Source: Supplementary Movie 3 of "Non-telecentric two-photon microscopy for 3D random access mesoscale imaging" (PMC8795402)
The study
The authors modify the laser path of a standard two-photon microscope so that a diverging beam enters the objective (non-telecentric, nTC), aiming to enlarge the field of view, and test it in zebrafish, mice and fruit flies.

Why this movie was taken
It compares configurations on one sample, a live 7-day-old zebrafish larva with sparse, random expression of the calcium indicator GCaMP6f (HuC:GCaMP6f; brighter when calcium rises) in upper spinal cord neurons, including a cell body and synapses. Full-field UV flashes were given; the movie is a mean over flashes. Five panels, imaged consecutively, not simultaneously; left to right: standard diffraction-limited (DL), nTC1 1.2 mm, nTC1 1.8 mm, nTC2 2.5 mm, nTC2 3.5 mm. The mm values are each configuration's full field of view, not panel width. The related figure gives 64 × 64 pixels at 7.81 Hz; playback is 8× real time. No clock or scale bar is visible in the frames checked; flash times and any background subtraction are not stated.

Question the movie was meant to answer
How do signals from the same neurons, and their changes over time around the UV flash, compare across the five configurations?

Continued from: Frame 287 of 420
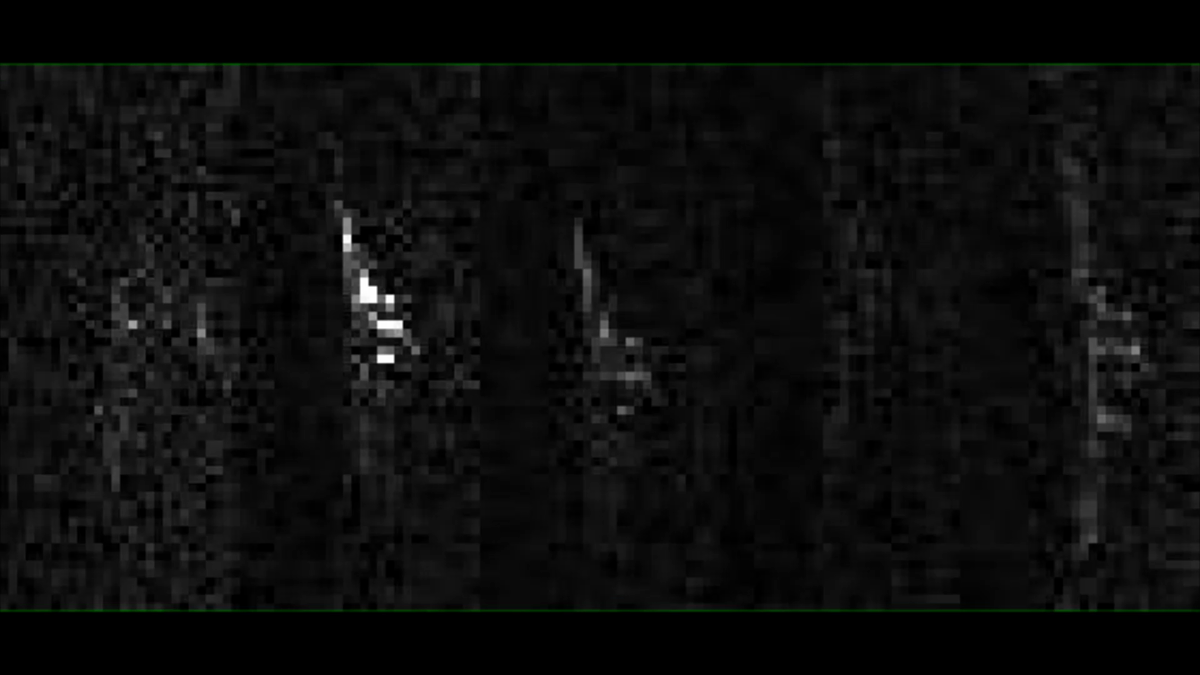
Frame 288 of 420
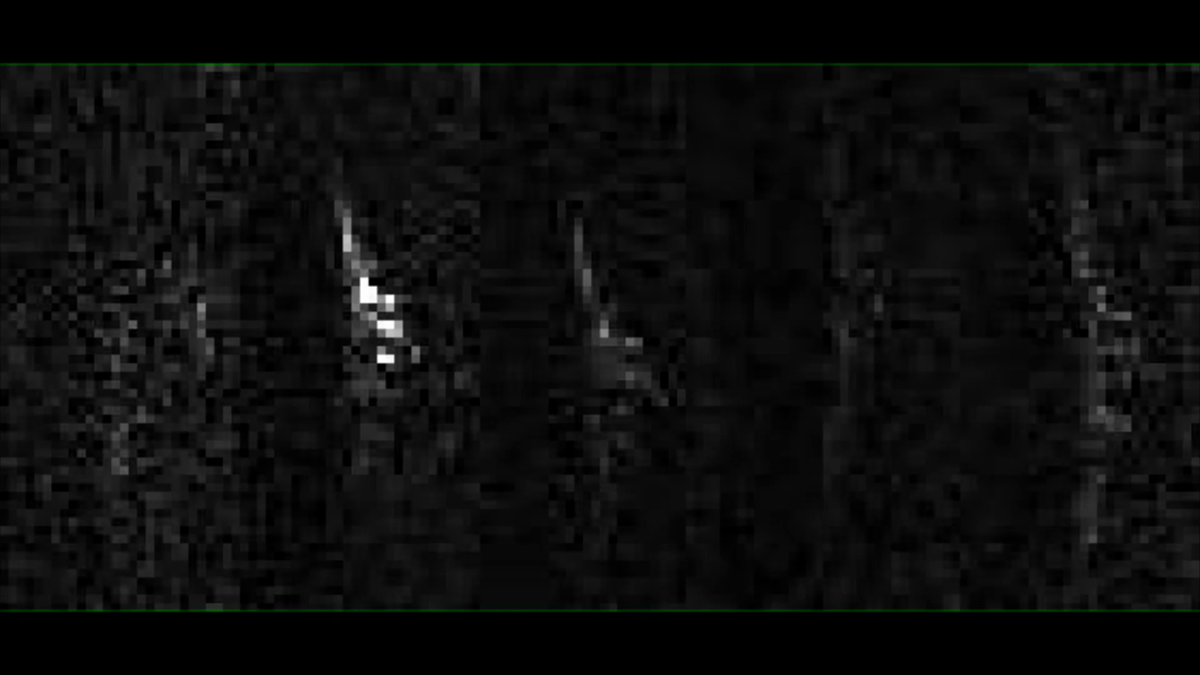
The strongly active neurons in nTC1 1.2 mm keep their calcium high, with no clear shift in the balance of influx and clearance over this single movie frame. GCaMP6f stays at display white in the upper and lowest cluster sites, and the neurite and middle site change no more than their usual flicker.

The nTC1 1.8 mm and both nTC2 traces lose a little more signal, continuing the decline of the last few movie frames. In DL the upper spot sinks toward noise while the lower one flickers up. None of these small changes needs a new burst of firing.

This is the last frame of the third pass through the average, so the response is cut off while nTC1 1.2 mm still holds most of its gain and nTC1 1.8 mm and nTC2 3.5 mm about half. The already bright opening of the average probably carries the rest of this decay, if the averaged window spans a whole flash cycle.

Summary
Larval spinal neurons respond to UV and other short-wavelength flashes (PMC7694941), probably through the retina or deep-brain photoreceptors and descending brainstem neurons. Spikes and synaptic input admit calcium, which brightens GCaMP6f until pumps and exchangers clear it. I followed frames 91–288.

The title card says the average is looped five times. Each pass lasts 66 frames, starting at 91, 157 and 223, and repeats even its noise, so this is one averaged response. A pass opens with the neurons already active, decays to rest over about 30 frames and stays quiet. At 136 (again 202 and 268) GCaMP6f rises abruptly in all five recordings. It peaks within two or three frames, except in nTC1 1.2 mm, which climbs again to a later maximum near 150; all decline from about 152. The jump lies mid-pass, so it is the best candidate for the UV response; the splices are at 156–157 and 222–223, where DL spots seem to return. The opening probably continues the response cut off at the end of the pass. A pass lasts 8.5 s if each frame is one scan, or about 18 s if the file plays at 30 frames per second at the stated 8×.

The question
Largely, for timing; only partly for signal. All five recordings show the same onset, including DL, whose upper spot rises and holds clearly (136–152). As displayed, nTC1 1.2 mm gives the brightest neurite and cluster and the longest response: at the end of the pass it keeps over four-fifths of its gain, nTC2 3.5 mm and nTC1 1.8 mm about half, and DL and nTC2 2.5 mm about a fifth. nTC1 1.8 mm shows a similar arrangement, dimmer and decaying about twice as fast. The nTC2 settings show elongated traces, perhaps merging depths, and 3.5 mm keeps a faint resting line.

The movie cannot rank sensitivity or response size: recordings were consecutive, display scaling and background subtraction are unknown, and nTC1 1.2 mm saturates at its brightest spots. Looping adds no replication, and the flash itself is not marked.

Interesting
First, the lowest nTC1 1.2 mm site stays bright when the cluster is quiet (260). It may have high resting fluorescence or be a bright non-neuronal object. I am confident it persists, but not why. Unsaturated raw traces, a structural co-label and a calcium-channel blocker would help.

Second, the separate spot beyond the cluster loses about 60% of its gain while the nTC1 1.2 mm cluster loses none and the 1.8 mm cluster about a fifth (203 with 209). It could be a bouton with fast clearance or another neuron with briefer firing. Confidence is moderate. Tracing the cell and imaging faster with single-trial fits would test this.

Third, light at the lowest site slides one row toward the cluster as activity decays and starts back at the onset (260 with 268), while the middle site fades without moving. nTC1 1.8 mm shows a similar shift. I am confident of the shift, less of its cause: a local flash-locked displacement, or a responsive site beside one that the flash suppresses. A calcium-insensitive red label, tail tracking and immobilised controls could separate these.

